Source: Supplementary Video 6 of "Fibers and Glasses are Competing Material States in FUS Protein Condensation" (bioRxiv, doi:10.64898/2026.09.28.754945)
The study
The authors reconstitute condensates in vitro from purified wild-type FUS tagged with mGFP. There are no cells. They add fragmented, preformed FUS fibers ("seeds") to nucleate fiber growth and film condensates and fibers by confocal fluorescence microscopy. Earlier work showed that FUS condensates age over time, with their internal dynamics slowing from liquid-like towards glassy.

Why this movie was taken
It belongs to a series in which condensates were incubated without seeds for 1, 24 or 48 h before seeding; the text assigns this movie to 24 h (not printed in the frames). Left panel: FUS-mGFP (green). Middle: proteostat (white), a dye that fluoresces when intercalated in cross-beta-sheet structures and so marks seeds and fibers. Right: merge. The matching figure shows maximum intensity projections; the movie is probably the same. Volumes were taken every 20 min; the printed clock runs from 0 to 720 min. Scale bar 10 µm.

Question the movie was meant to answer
After seeds are added to condensates aged for 24 h, what happens to the proteostat signal and to the condensates over 12 h?

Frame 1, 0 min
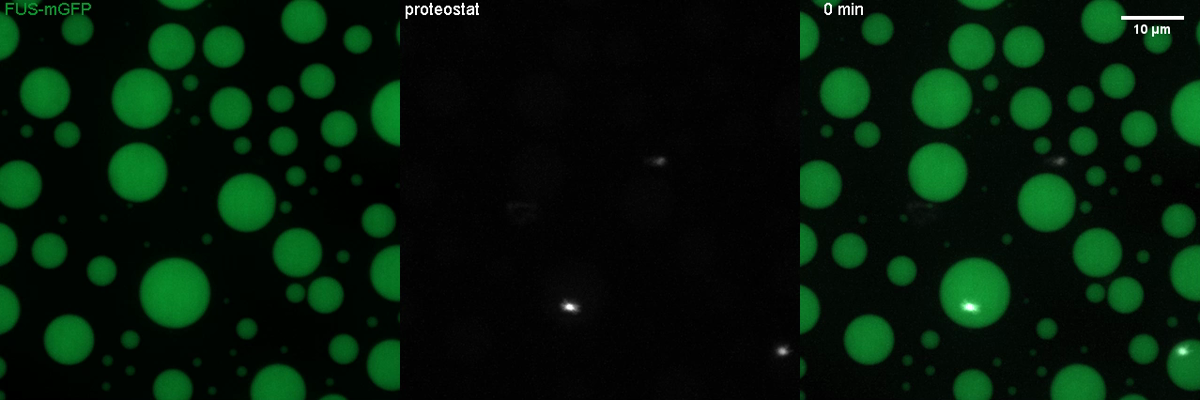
FUS is an RNA-binding protein whose disordered prion-like domain and arginine-rich regions make many weak, reversible contacts. These let the purified protein separate into dense condensates surrounded by dilute solution. FUS can also stack into cross-beta fibers, a more ordered state that is usually slow to nucleate. Preformed fiber fragments bypass that step because their ends template incoming FUS. The experiment asks whether condensates aged for 24 h, whose internal dynamics have probably slowed, can still supply protein to growing fibers, and whether they survive doing so.

At the start, nearly all visible FUS-mGFP sits in smooth, round condensates up to about 11 µm across. Their shape shows that surface tension rounded them at some stage, but an aged, glassy droplet could keep that shape, so it does not prove they are still liquid. The condensates are almost dark in proteostat, so a day of aging has produced little detectable cross-beta structure. Proteostat instead marks a few compact seeds: two bright ones coincide with condensates, and fainter, diffuse ones lie in the dilute phase. If this is a projection, the bright seeds could be inside the condensates or on their surfaces. No fibers are evident yet, so this is essentially the state before growth.

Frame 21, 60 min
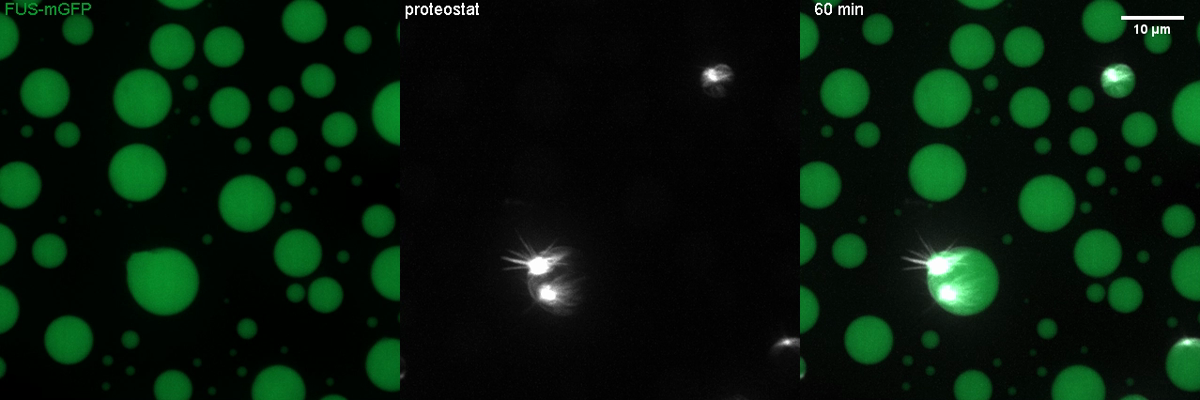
Seeds are now templating fibers at the 24 h condensates. By 15 min several seeds sit in or against the largest condensate, having probably drifted in or shifted position. By 30 min they bristle with proteostat-positive spikes, so FUS is adding in cross-beta form. One aster grows just outside the condensate, probably drawing on the dilute phase, which condensates can replenish. A small condensate that was dark gains a seed by 45 min and then fills with fiber signal.

Between 45 and 60 min the outer aster meets the large condensate, which shifts about 2.7 µm toward it and develops a blunt corner while fibers spread across it, over its surface or through its interior; a projection cannot tell which. A smaller neighbor vanishes in the same interval, and the large body's apparent volume rises by most of what that neighbor held, so it was probably captured and fused. Another vanishes beside a seeded condensate at the field edge, fate unresolved. Fiber bridging and wetting could pull these bodies together, implying the aged material can still deform. Condensates without seeds stay round and nearly dark, so conversion remains seed-dependent.

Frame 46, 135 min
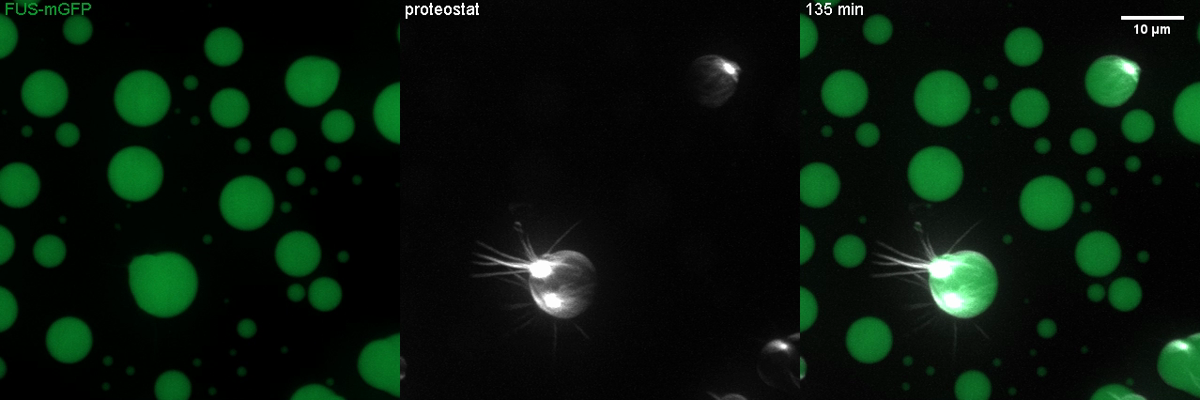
Fibers are drawing neighboring condensates into seeded ones, and the 24 h material still flows enough to merge. Between 60 and 75 min, two unseeded neighbors of the small, fiber-filled condensate vanish and one larger body appears with the aster in its corner. Its apparent volume roughly matches the three combined, favoring coalescence over dissolution. Fibers probably bridged the gaps and pulled by capillary wetting, though no bridge is resolved and drift along a protein gradient could also bring condensates together.

This upper merged body is already round by 75 min except where the aster holds a corner, so its material yields while the fiber bundle probably resists surface tension. Its fibers then fan from that corner across the acquired FUS by 135 min. The large condensate's outward spikes roughly double to about 10 µm, and proteostat spreads over it as streaks and a faint bright rim, suggesting that part of the new fiber lies at the condensate surface, as fibrils do at hnRNPA1 condensates [PMC10533390].

The seeded bodies at the lower edge also grow by capture: one large neighbor vanishes by 120 min and at least two more by 135 min as these bodies swell and become lobed. One further condensate disappears by 90 min, fate unresolved. The others stay round and dark, but they have lost about 7% in diameter since the start, so FUS is probably already leaving them.

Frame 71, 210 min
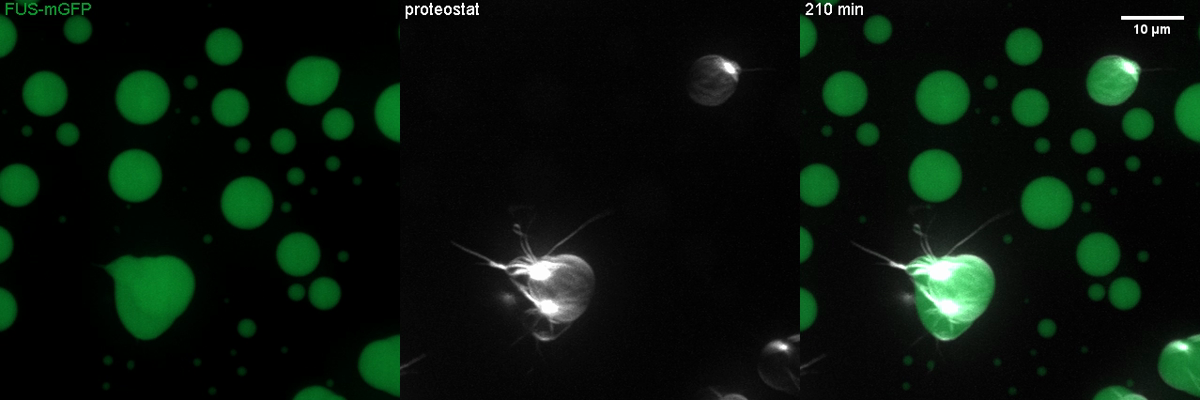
Fibers are now visibly capturing condensates, which strengthens the earlier bridging-and-wetting reading. By 165 min the aster's longest spikes touch a small unseeded neighbor. By 180 min that condensate is gone, FUS coats the bases of the spikes, and the formerly splayed fibers are pinched into one bundle with a pointed tip. This looks like elastocapillarity: the condensate wets the fibers, and its surface tension draws them together while it is pulled inward.

Lower spikes probably did the same between 180 and 195 min, when two more condensates vanish and a large lobe appears beneath the seeded body. The lobe starts nearly dark in proteostat, so it is captured material not yet converted, with a few fibers fanning through it. By 210 min it has smoothed but not rounded: the 24 h material still flows, while the fiber scaffold probably resists full relaxation.

The upper seeded condensate extends a thin outward fiber. Untouched condensates stay round and dark, so contact with fibers or seeds still precedes any conversion. They are not inert, though: they lose another 4% or so in diameter, as expected if fibers draw FUS from them through the dilute phase.

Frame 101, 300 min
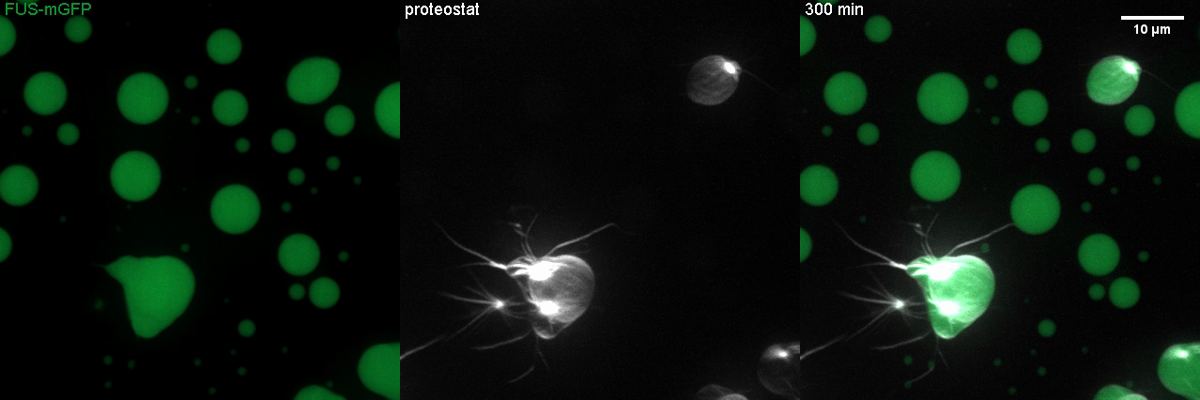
Fiber growth now has a second front, and contacts show that capture can stall. Beside the large merged body, a diffuse seed resolves into an aster whose spikes reach roughly 10 µm by 300 min. Settling into the imaged volume may explain some of its sharpening, but its lengthening arms indicate growth. It carries little FUS-mGFP and sits outside any visible condensate, so it probably draws on dilute FUS that condensates replenish. A condensate at the field edge shifts outward between 240 and 255 min and is out of view by 300 min, so its fate is unknown.

Between 225 and 240 min, a large unseeded condensate shifts about 2 µm onto the tip of a long fiber, probably pulled as it wets the tip. It then stays there, round and dark, for an hour. By 270 min the upper body's thin fiber bends over and its tip meets the large condensate at the field edge, which also stays round and dark. Touching one fiber tip therefore neither quickly converts nor absorbs a condensate. A condensate only about 1.3 µm wide behaves differently: after resting for hours it moves some 4 µm toward the large merged body between 285 and 300 min.

The upper seeded condensate elongates and the large body's lower lobe narrows, suggesting that growing internal or surface fibers increasingly overcome surface tension. Unseeded condensates keep shrinking, by about 5% in diameter over the interval.

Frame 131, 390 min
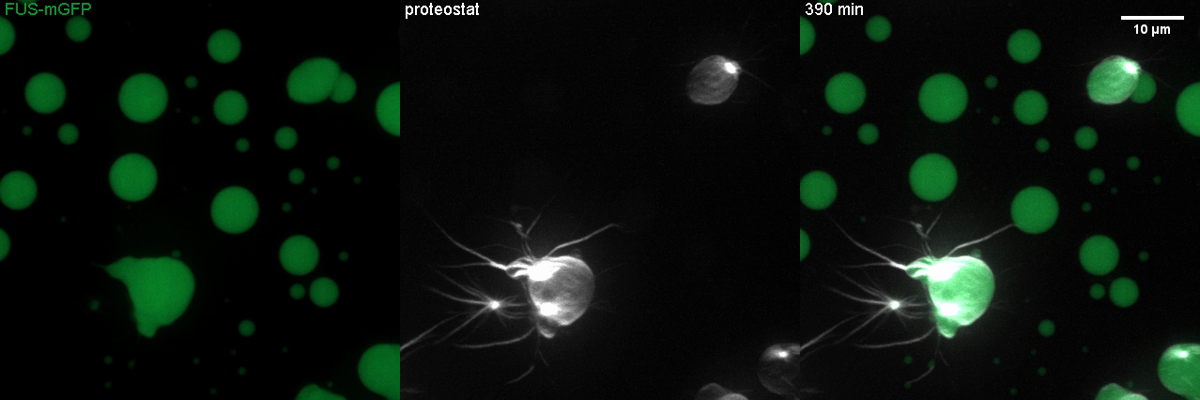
Fibers at the upper seeded condensate now appear to capture a neighbor. The unseeded condensate beside it barely moves through 375 min, then by 390 min has moved about 5 µm to lie against the seed-bearing pole, where thin fibers emerge. Waiting and then jumping toward the fiber base suggests a fiber touched it and wetting pulled it in, though the contact itself is not resolved. It still looks round, separate and dark in proteostat, so attachment precedes fusion or conversion, unless the two merely overlap in projection.

Two other attachments stall. The tiny condensate that was approaching the large merged body docks on its surface by 315 min and remains a separate bump. On the opposite side, the tip of the long pinched fiber nears a larger condensate, which steps about 0.8 µm toward it between 360 and 375 min and then stops, round and dark. Like the condensate already held on another fiber tip, it is attached at most.

The large body's lower lobe shrinks to a narrow knob threaded by fibers, probably as its FUS flows or converts into the scaffold, and the neighboring aster's arms lengthen modestly. All unseeded condensates shrink, by about 4% in diameter over the interval, at a nearly steady pace that fits fibers gradually depleting the dilute phase, although compaction is possible.

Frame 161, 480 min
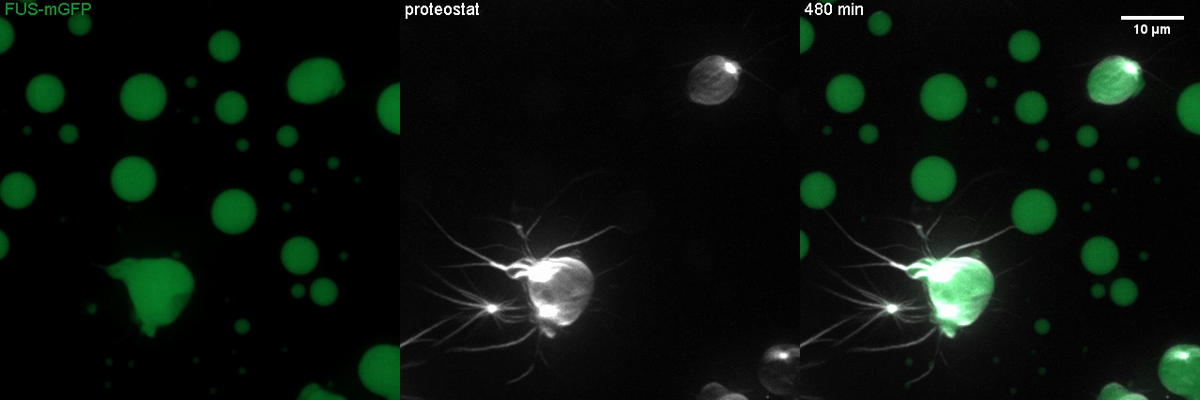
The upper seeded condensate is now absorbing the neighbor it attached at 390 min, which confirms physical contact rather than overlap in projection. The neighbor keeps a distinct outline at first, then its lobe sinks steadily into the host. By 480 min only a shallow, FUS-positive shoulder remains near the seed-bearing pole, and it lies outside the host's proteostat outline, so the arriving material is still largely unconverted. Fusion takes at least 90 min, whereas earlier mergers finished within 15 min. Further aging probably makes the material more viscous, or the host's fiber network slows flow; the movie cannot separate these.

At the large merged body, FUS-mGFP starts to thin along the lower right flank by 450 min and has dropped by about a third there by 480 min, while proteostat over the same region does not fall. Mobile FUS may be flowing away from a stiff fiber shell. The long pinched fiber lengthens until its tip meets the condensate that had stepped toward it, which stays round. A small condensate on the lower right creeps about 0.8 µm toward the large body.

Unseeded condensates keep shrinking, about 5% in diameter. A half-maximum outline makes bleaching an unlikely cause, so this supports gradual supply through the dilute phase. They remain round and dark.

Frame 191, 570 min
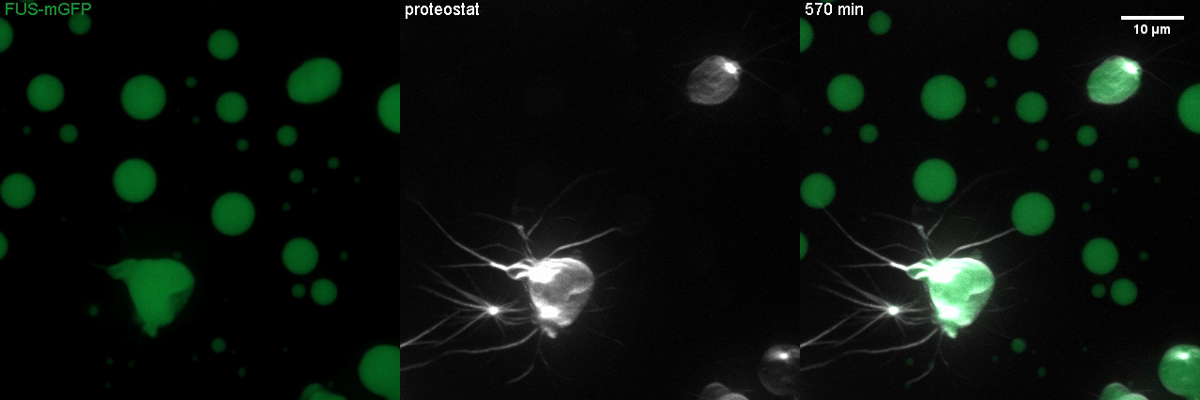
The large merged body is separating into a fiber scaffold and a retreating FUS-rich phase. FUS-mGFP in the notch on its lower right flank falls steadily to about half of that in the body, while proteostat there holds constant and brightens along a crease at the retreating edge. FUS does not vanish from the notch, as expected if a thin, FUS-containing fibrous shell is left when mobile FUS is drawn toward denser fibers or used up by their growth. Because this is gradual and directional, the fibers, not surface tension, probably now set the shape, and the crease suggests that the shell is beginning to fold.

The small unseeded condensate to the body's lower right keeps creeping until 510 min, then moves about 5 µm by 540 min. A thin fiber from the large body now runs to its edge, so it has probably been caught at the tip. It then drifts back by about half a micrometer with the fiber still attached, and remains round and dark: attachment, not absorption.

The last shoulder of the captured neighbor disappears into the upper condensate by about 510 min, completing a fusion of roughly two hours. The body smooths to an ellipsoid without becoming a sphere, suggesting that its fibers resist full rounding. Unseeded condensates stay round and dark but lose another 5% or so in diameter.

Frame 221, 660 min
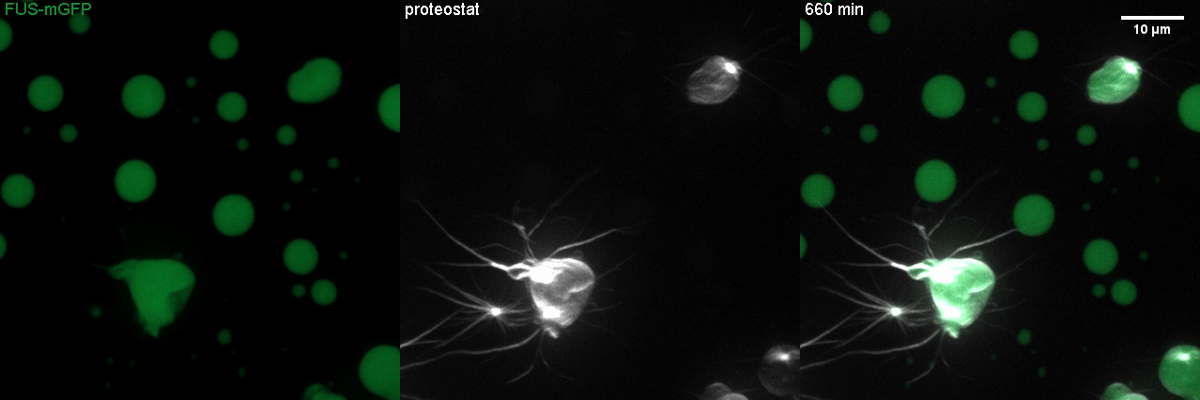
Seeded condensates are now remodeling slowly around their fiber networks, with no clear new fusion or capture. The upper one, which had become an ellipsoid, indents along one flank until it is waisted and bent. Proteostat and FUS-mGFP indent together there, and bright proteostat folds sharpen across the body, so its fibrous shell is probably buckling inward as the FUS within is lost or consumed. This differs from the notch in the large merged body, where FUS thinned while proteostat stayed. Fusion of its neighbor may be complete, but the shape is not settling.

The large body changes little beyond a slightly deeper FUS notch and a sharper proteostat crease, and outer fibers barely lengthen. Growth may be limited by slow supply from the aged material or depleted dilute FUS.

The small condensate to its lower right shifts another 1.7 µm, mostly sideways, but the fiber from the large body still ends at its edge and swings with it. This supports a tether at the fiber tip more than free drift. The condensate on the other long fiber tip remains round and dark, as do untouched condensates, although all of them lose about another 4% in diameter.

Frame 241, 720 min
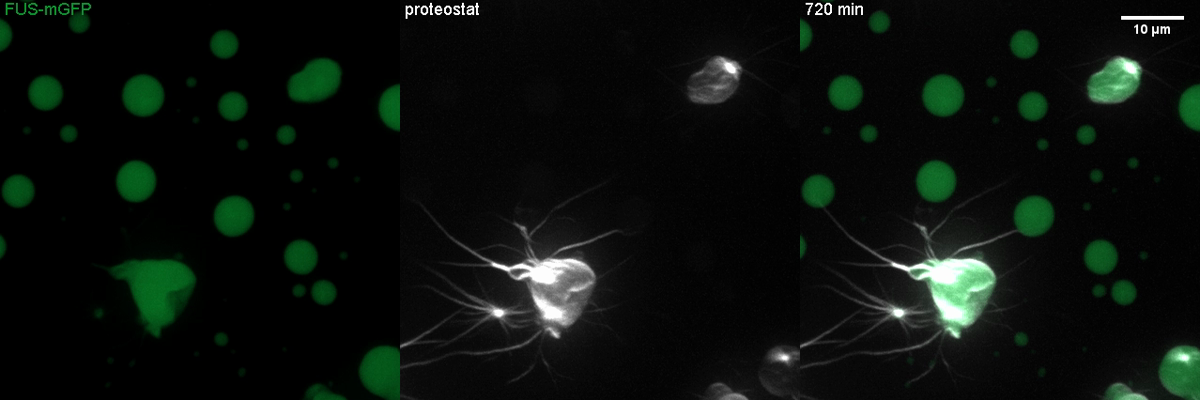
The fiber system is now nearly stationary: fibers barely lengthen, no condensate fuses or is newly captured, and the FUS notch and the waist in the two seeded bodies hold with only marginal change. Fiber growth has probably slowed because the aged condensates release FUS slowly or the dilute phase is depleted. Slow conversion could continue unseen where proteostat is already very bright. The seeded bodies stay angular or bent, so their fiber networks apparently bear load and prevent surface tension from rounding them. Unseeded condensates have not stopped changing; they lose another 2–3% in diameter.

The condensate on the long fiber tip remains round and dark after about 8 h of apparent contact, so contact can be insufficient for conversion or absorption within this time. The small tethered condensate moves about 0.7 µm closer to the large body while its fiber visibly bends, and it too stays dark.

Over 12 h, proteostat signal expanded from seeds into fibers and seeded condensates, which merged early and later deformed. Most condensates without seeds stayed round and dark while losing about a third of their diameter, so 24 h aging permits seeded conversion without causing detectable spontaneous conversion here.

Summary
FUS forms condensates through weak, reversible contacts, while fiber fragments template its addition in cross-beta form. At 0 min proteostat marked only a few compact seeds. By 30–60 min fibers grew from them, both across condensates and outward. Between 60 and 75 min neighbors merged with a seeded body that was already nearly round by 75 min, so the 24 h material could still flow. By 135 min seeded bodies at the field edge had also taken up neighbors, and from 165 to 195 min more were absorbed where spikes reached them, probably by capillary wetting. A second aster grew by 300 min. Later contacts were slower or stalled: a neighbor attached at 390 min took about two hours to fuse, several condensates stayed unconverted on fiber tips, and one tiny condensate stayed docked but separate on a seeded body from 315 min. From 450 min FUS-mGFP thinned beneath part of one proteostat-positive shell, and after 570 min a second seeded body buckled. By 720 min fiber growth was slight.

Throughout, unseeded condensates shrank steadily from the start while staying round and dark. Those above about 2.4 µm lost 31–40% in diameter, leaving roughly a third or less of their apparent volume.

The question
After seeding, proteostat signal spreads from compact seeds into long fibers and over or through the seeded condensates (0, 135 and 390 min), then nearly plateaus from about 450 min. Seeded condensates merge with neighbors, then become angular, notched or waisted; they do not disappear. Unseeded condensates stay round and nearly dark while shrinking, including those held at fiber tips. The movie answers clearly that 24 h condensates still support seeded fiber growth. It answers only partly how completely condensates convert, because proteostat saturates at the seed cores and projection cannot separate a surface shell from internal fibers. It cannot by itself show the effect of age, and the 24 h age is not printed. The clock advances in 15 min steps although volumes are described as every 20 min, so absolute rates could be off by about a third.

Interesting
First, unseeded condensates from about 2.4 to 9 µm shrink by similar fractions, with little dependence on distance from seeded bodies. Only those under about 2 µm lose more, and few vanish. Diffusion-limited dissolution should remove small ones much sooner, and a fixed interfacial loss rate should take the same length from every radius, so neither simple law fits; compaction may contribute alongside FUS loss to fibers. In the companion movie that is presumably the 48 h sample, many unseeded condensates also shrink to about 0.7 of their diameter. Shrinkage is certain, since outlines taken at half of each condensate's own brightness resist dimming; its cause is not. Test: unseeded controls, quantitative phase imaging and dilute-phase concentration over time.

Second, one condensate touches a fiber tip for about 8 h without visible conversion or absorption, and at least three others are held at tips later. Contact at a tip seems to capture without converting, at least at this age. Ends may be inactive, or aging may have formed a resistant surface. Confidence is moderate. Test: place fresh and aged condensates on fibers with optical tweezers, with FRAP.

Third, in the largest seeded body FUS-mGFP falls to about half while proteostat holds, whereas in the upper body both indent together. Both fit a load-bearing fibrous shell losing the FUS inside it, draining in one place and buckling in another. The measurements are clear; the mechanism is a guess. Test: 3D two-color imaging, FRAP on both sides of the notch, and dissolving the liquid phase to see whether the shell remains.

